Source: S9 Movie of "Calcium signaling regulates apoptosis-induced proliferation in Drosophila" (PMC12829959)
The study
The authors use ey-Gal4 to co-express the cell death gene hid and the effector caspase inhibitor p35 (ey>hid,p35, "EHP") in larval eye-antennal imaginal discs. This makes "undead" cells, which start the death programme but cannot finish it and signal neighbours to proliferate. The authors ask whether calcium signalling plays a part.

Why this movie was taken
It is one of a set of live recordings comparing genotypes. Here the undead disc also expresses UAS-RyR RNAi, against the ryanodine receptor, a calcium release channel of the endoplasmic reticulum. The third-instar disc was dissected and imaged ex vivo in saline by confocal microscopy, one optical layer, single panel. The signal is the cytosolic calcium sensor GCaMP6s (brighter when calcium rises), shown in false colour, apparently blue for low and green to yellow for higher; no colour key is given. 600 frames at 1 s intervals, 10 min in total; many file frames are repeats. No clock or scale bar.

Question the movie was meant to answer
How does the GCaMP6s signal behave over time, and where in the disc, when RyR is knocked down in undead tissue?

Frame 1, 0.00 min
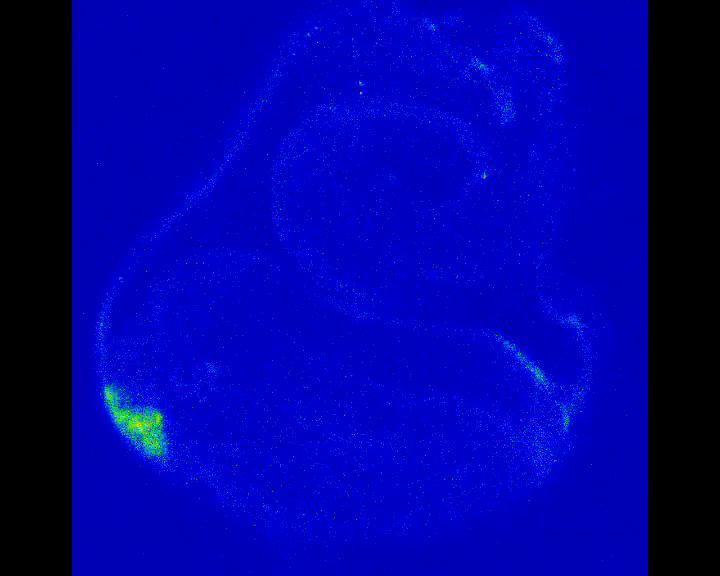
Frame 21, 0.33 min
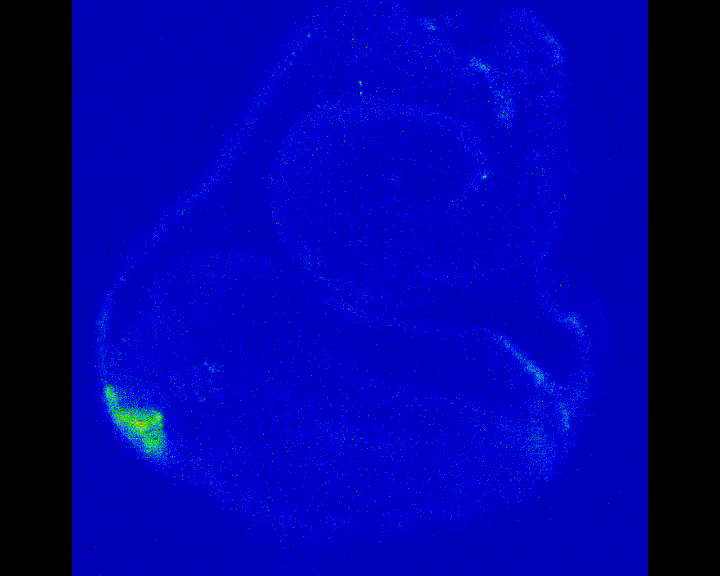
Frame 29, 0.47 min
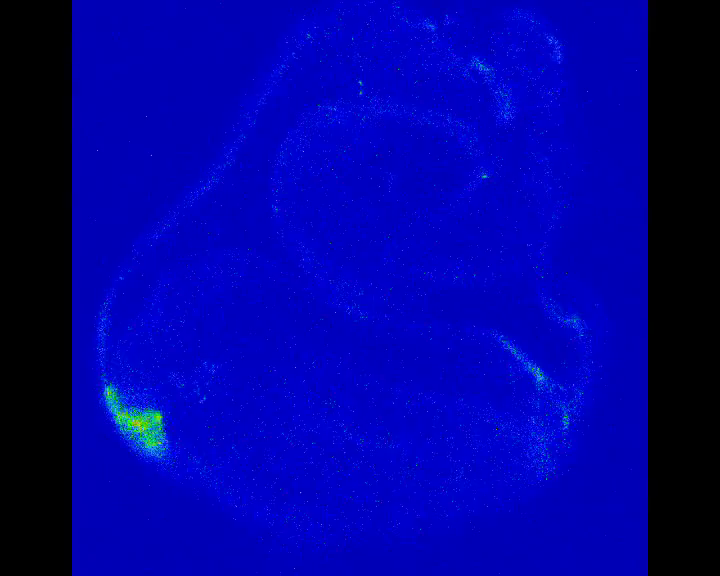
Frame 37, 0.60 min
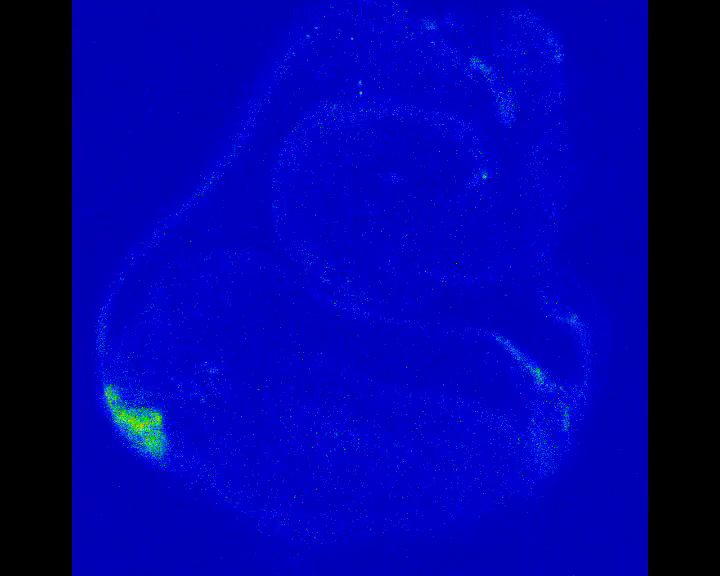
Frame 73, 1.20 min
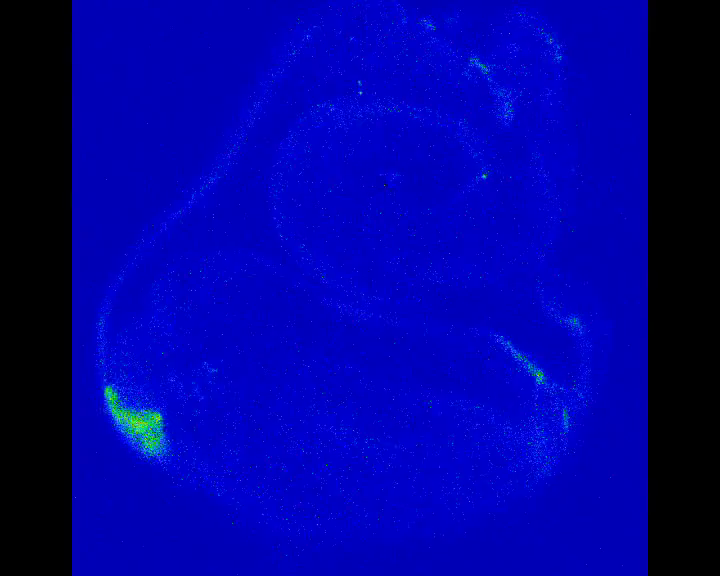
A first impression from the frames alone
Most of the RyR-RNAi undead disc stays calcium-quiet for 10 min. Seen: most of the epithelium stays near the GCaMP6s baseline and no wave crosses either lobe. Comparison from the notes: undead discs without RNAi or with mock RNAi have about ten times more bright tissue and many more local rises (about 135 and 55, against 2 or 3 here), while ey-Gal4 alone and Dronc RNAi are quiet. Inference: RyR, not only IP3 receptors, may carry or amplify much of the undead calcium activity. This would be unexpected, because epithelial disc waves in earlier work were tied to IP3 receptors. Only one disc and one layer per genotype are available, and less undead tissue or less sensor would look the same.

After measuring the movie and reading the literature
RyR knockdown quiets calcium in undead discs
In the one filmed fly eye disc where the ryanodine receptor was knocked down in 'undead' cells, almost no calcium flashes occurred over 10 minutes, a result that the authors already count in seven such discs.

Two tests that the mechanism needs could not be run: an acute block of the ryanodine receptor (RyR) in an established undead disc, and a calcium-independent reporter of sensor amount. And only one RyR-RNAi disc is filmed. With that said, the first reader's observation holds.

Undead discs crackle with calcium flashes; this one hardly does. I turned the false colour back into an approximate linear scale and counted local rises. The RyR-RNAi disc had three in ten minutes, one of them marginal, all in the bright group at the margin. The undead disc had 165 and the mock-RNAi disc 166. ey-Gal4 alone had 20, TrpA1 RNAi 16 and Dronc RNAi 3. Mock is the better control, because the undead disc drifts and shows some downward events too.

Is there simply less bright tissue, or a dimmer picture? In tissue of matched brightness the RyR disc had 1 event in 655 blocks, against 24.5 and 31.5 per thousand in the active discs. Dimming the active movies to 0.3 left 25-29 events, though at 0.1-0.2 nearly all were lost. One measurement spoke against the quiet: at a very low cut-off the RyR movie had 192 rises, nearly as many as the active discs. Mapping them put 187 in the empty saline and none in dim tissue. Faint isolated rises below about 5 units could still be missed, and a silent antennal lobe is trivial, since flashes are reported only in the ey-Gal4 domain.

The paper already reports this. Its text cites this movie for reduced signal and flashes; Figure 4 shows seven against seven discs, about 6.7 against 1.1 flashes per ten minutes, and lower mean signal in 13 against 9 discs. Its model has RyR amplifying calcium entry through TRP channels. S6 Fig, with the single traces, is not supplied.

That RyR carries or amplifies the activity is the authors' own interpretation, and is partly supported. RyR RNAi also lowers ROS and hemocytes, MMP1 and Wg, and normalises eye patterning, and TRP-channel or Dronc RNAi discs are similarly quiet. Loss of release and collapse of the feedback loop are therefore not separated, and the authors say that epistasis is open. The claimed surprise is weak: the wing-disc study behind it set RyR aside and studied long-range waves, while RyR RNAi was already shown to lower calcium and block damage-driven proliferation in gut stem cells.

Verdict: real in the one disc filmed, already published by the source, nothing left as new; low interest.

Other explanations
1) Indirect: RyR loss lowers ROS/JNK, so the disc is less undead. For: normal-looking shape; fewer hemocytes and less ROS; MMP1 and Wg down and ELAV normalised; other knockdowns look alike. Against: nothing decisive; per matched tissue there are still fewer events than in ey-Gal4 (1.5 against 8.4 per 1000 blocks, but 1 event, 1 disc). Contributes about 70%; main cause about 35%. 2) Lower gain or less sensor. For: backgrounds differ among movies; 0.1-0.2x dimming would hide the events. Against: disc tissue is 5.9 units above background against 7.5 and 6.3 in EHP and mock; quiet persists in brightness-matched tissue. About 7% as sole cause. 3) Gal4 dilution: mock also carries a UAS-RNAi and is active; under 3%. 4) Trivial quiet: flashes are reported only in the ey-Gal4 domain, so a silent antennal lobe tells nothing; true for that part of the 'whole layer'. 5) Unlucky choice of one disc: unlikely given 7 plotted discs.

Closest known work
PMC12829959 (source, opened): the same result and movie, 7 against 7 discs; nothing is left as new. PMC5451214 (opened at passages): RyR or TRPA1 RNAi lowers basal GCaMP6s signal in fly gut stem cells and is required for ROS-driven calcium rise and damage-induced proliferation; same channels and logic, other tissue, no undead cells. PMC4980486 (opened at passages): slow wing-disc waves abolished by InsP3R knockdown; RyR set aside; a different event. Abstracts only: PMC5317010 (disc spikes and waves), PMC3629559 (calcium flash and DUOX at wounds).

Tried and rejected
Weak widespread activity in the RyR disc: 192 rises at a 1.5-unit cut-off, almost all upward (2 downward), looked real and went against the claim; mapped, 187 lie in saline and none in dim tissue, so rejected. My earlier label 'noise-dominated' had not been tested; it is now. Gain alone: rejected to 0.3x, not at 0.1-0.2x. Less bright tissue alone: rejected by the brightness-matched rate. Counter blindness: real below about 5 units in dim tissue for isolated blobs. EHP as a clean control: weakened by drift and downward events; mock kept. dF/F >0.3 counting gives RyR 1, Dronc 2, TrpA1 5, ey-Gal4 16, EHP 59, mock 89. Bleaching: no.

